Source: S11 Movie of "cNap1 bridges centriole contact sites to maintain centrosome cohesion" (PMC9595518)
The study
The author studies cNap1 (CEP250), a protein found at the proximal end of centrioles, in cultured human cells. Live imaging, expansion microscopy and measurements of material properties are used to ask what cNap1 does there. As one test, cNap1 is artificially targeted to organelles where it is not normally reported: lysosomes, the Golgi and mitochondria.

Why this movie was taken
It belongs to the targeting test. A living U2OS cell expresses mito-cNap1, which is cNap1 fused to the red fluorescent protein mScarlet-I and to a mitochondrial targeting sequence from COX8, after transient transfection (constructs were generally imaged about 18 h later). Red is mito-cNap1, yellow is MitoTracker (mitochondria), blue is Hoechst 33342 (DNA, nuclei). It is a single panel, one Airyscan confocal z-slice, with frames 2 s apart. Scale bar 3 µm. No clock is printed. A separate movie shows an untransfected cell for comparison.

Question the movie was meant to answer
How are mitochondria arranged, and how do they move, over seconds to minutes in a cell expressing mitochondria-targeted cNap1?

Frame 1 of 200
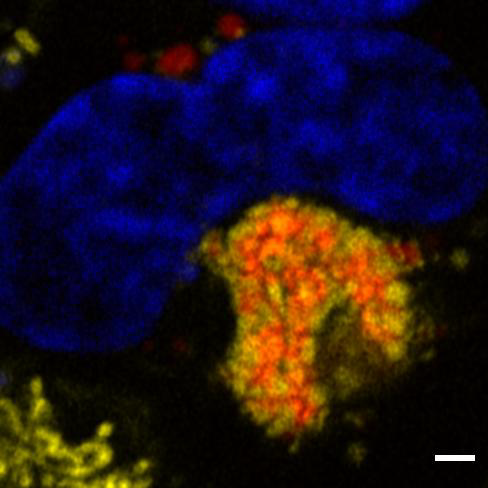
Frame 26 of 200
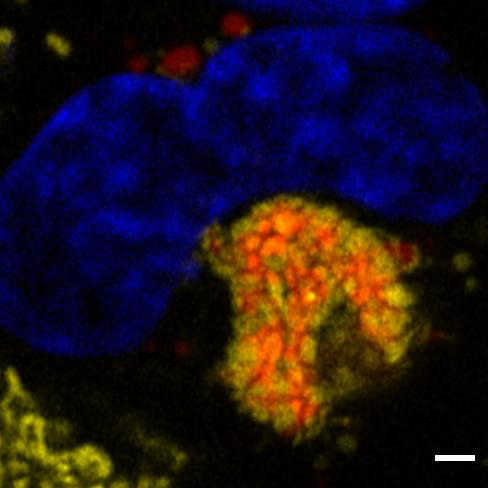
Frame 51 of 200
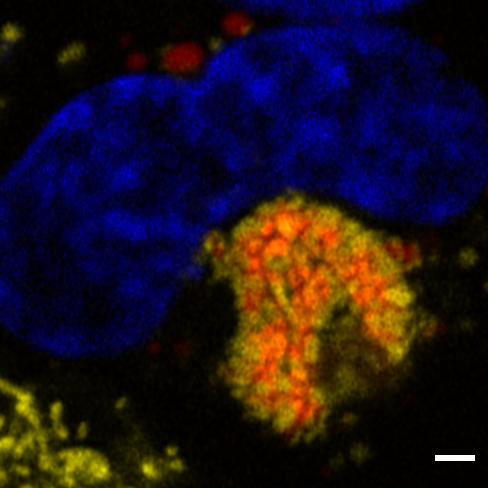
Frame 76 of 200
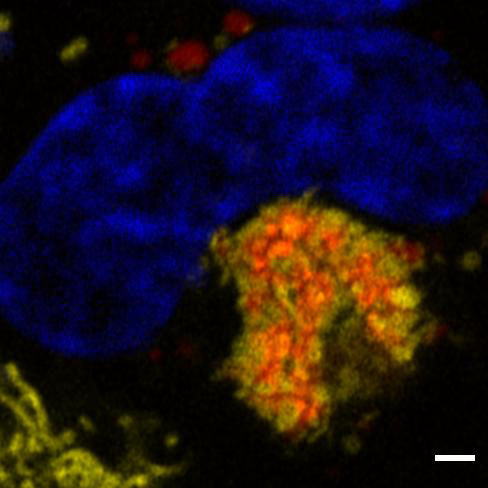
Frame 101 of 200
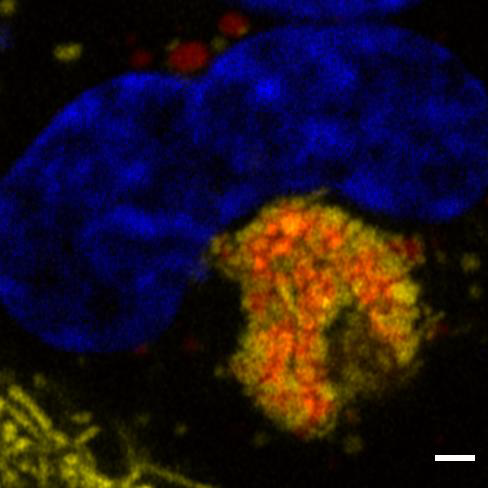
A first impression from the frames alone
An intense MitoTracker-rich body dances inside one fixed mito-cNap1 pocket of an otherwise solid-like mass. Seen: a compact dot, sometimes among the strongest MitoTracker signals in the section (clearest in frames 12, 23, 26, 86, 143, 165, 171, 188), appears at different places inside the same rounded patch. It vanishes between showings while the strand and patches around it keep their order. In some frames (for example 52 and 63) the patch looks ring-like with a paler interior. Earlier notes measured moves of about 1 µm in 2 s and rests at two sides of the pocket. Inference: this resembles Brownian motion of a body inside a fluid-filled compartment, so the patch may be a swollen mitochondrion, vacuole or autolysosome-like cavity with a free fragment inside. A membrane potential flash in a fixed mitochondrion would not explain the displacement. A nanoscale fluid cavity inside a cNap1-rich solid is not explained by the background.

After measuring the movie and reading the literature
A bright speck jitters inside a frozen clump
In one cell whose mitochondria have been stuck together into an almost motionless clump, a single very bright mitochondrial-dye speck keeps vanishing and reappearing at different places within a fixed space about 2 µm long, probably because it drifts freely in a tiny enclosed pocket.

What cannot be tested comes first: the movie has no lysosomal, outer-membrane or matrix marker and only one plane, so neither the compartment nor the identity of the speck is shown. There is one such pocket, in one cell, in the only mito-cNap1 movie.

The cell gathers its mitochondria into a compact mass that barely rearranges. Near the apex of the cleft, one intense MitoTracker-rich speck behaves differently. It recurs as a compact dot and disappears again, passing a strict threshold in 65 of 200 frames. The map of peak minus median brightness shows one strong feature in the mass, the cloud of its positions.

Its motion is confined. Positions fill about 1.5 x 0.6 µm, and squared displacement rises from 0.36 µm² at 2 s to a plateau near 0.5-0.6. Injected test dots are located to within about 0.1 µm. In frames 22 and 39 the dot is a streak, as if caught moving. Most 2 s moves are smaller than the first reader's 1 µm, with rests at 164-166 and 167-172.

Could fixed mitochondria light up in turn? For all 65 positions one cloud beats two or three sites, and simulations show that the test would find two or three. But the 21 brightest appearances prefer three clusters, partly because of rests, and four or more sites cannot be excluded. I keep a single moving body at about 75%.

What might it float in? Simulation gives roughly 0.03-0.15 µm²/s, though no one value fits both displacement and brightness memory. The author's beads moved at 0.00017 in cNap1 condensate and, by my reading of Fig 3G, about 0.002 in cytoplasm. So the speck is unlikely to be embedded in condensate, and a watery lumen is the better guess. Against it, mScarlet is locally high where the dot appears; there is only a shallow dip across the short axis, and no MitoTracker rim.

The leading identity is a lysosome holding mitochondrial membrane: MitoTracker-positive inner-membrane vesicles about 0.5 µm across inside lysosomes are published. A cytosolic gap or a vase-shaped mitochondrion remains open.

Flash counts isolate this site in S11 (45 against 12). No like body was recognised in three other movies, but traffic makes that weak. The paper reports only cohesion and reduced movement, and Figs 5F and S3I do not show the speck. Whether cNap1 causes the pocket is untested.

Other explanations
1. Several fixed mitochondria brightening in turn (about 12%). For: intermittency; the 21 brightest positions prefer three clusters; with four sites the single-cluster fit is rejected in 36, 5 and 3 of 40 simulations and with five in 14, 2 and 1 (jitter 0.08, 0.15, 0.20 µm), so four or more are not securely excluded. Against: continuous cloud for all 65 positions, streaks in frames 22 and 39, no two distinct dots at once.
2. Mitochondrial fragment or vesicle in an unsealed cytosolic gap between cohered mitochondria (about 25%). For: no wall resolved, mitochondria all round. Against: faster than my estimate for the paper's beads in cytoplasm; no second case in the mass.
3. Dense fragment inside one swollen mitochondrion, or in the cytosol-filled cavity of a vase-shaped mitochondrion (about 15%). For: such cavities of hundreds of nm to a few µm are known; shallow mScarlet dip on the short axis. Against: no MitoTracker rim.
4. Motor-driven shuttling (about 8%). For: elongated cloud, rests near its ends. Against: plateau by about 8-10 s. 2 s sampling cannot exclude it.
5. Noise, drift, focus jitter or compression (<2%). Against: many noise SDs, neighbours steady, injected-dot error far below cloud size.
6. Autofluorescent or dye-binding debris in a lysosome (counted in the lysosome share). The blue test gave no support; red is clipped, so undecided.

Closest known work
Nearest: PMC7616637 (opened, passages read): MitoTracker-positive inner-membrane vesicles about 0.5 µm across (VDIMs) are taken into lysosomes. Same: size, dye-positive, enclosed. Differs: no cNap1 or arrested clump, and no random motion in a roughly 2 µm lumen in the passages read. Left as new: a freely moving dye-rich speck persisting over about 6.5 min inside an artificially cohered mass, in one example.
PMC5762872 (opened, passages read): uncoupled mitochondria become vase-shaped with cytosol-filled cavities. Same: cavity of similar size. Differs: no moving body.
PMC9595518 (source, passages read): bead diffusion in cNap1 condensates and cytoplasm; differs, inert beads.
PMC9700044 (abstract only): autophagic bodies accumulate in the yeast vacuole; their random motion there is recalled, not checked.
PMC9568670 (abstract only): a dominant negative mitofusin makes stable perinuclear mitochondrial clusters; no trapped moving body in the abstract.

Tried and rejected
Low-threshold tracking (25) gave 124 detections with false hits and a broader cloud; replaced by local registration and threshold 45, then repeated at 60, 80 and 100. Two or three fixed sites rejected for all 65 positions but not for the 21 brightest; four or more not excluded. A blue excess at the dot (+5.6) matched mitochondria of equal brightness. A cNap1-free hole: not found, only a shallow short-axis dip. cNap1 exclusion from the body: only 3 unclipped frames, undecidable. Similar bodies in S9/S10/S12: none recognised, weak test. A single diffusion coefficient did not fit both displacement and brightness memory.

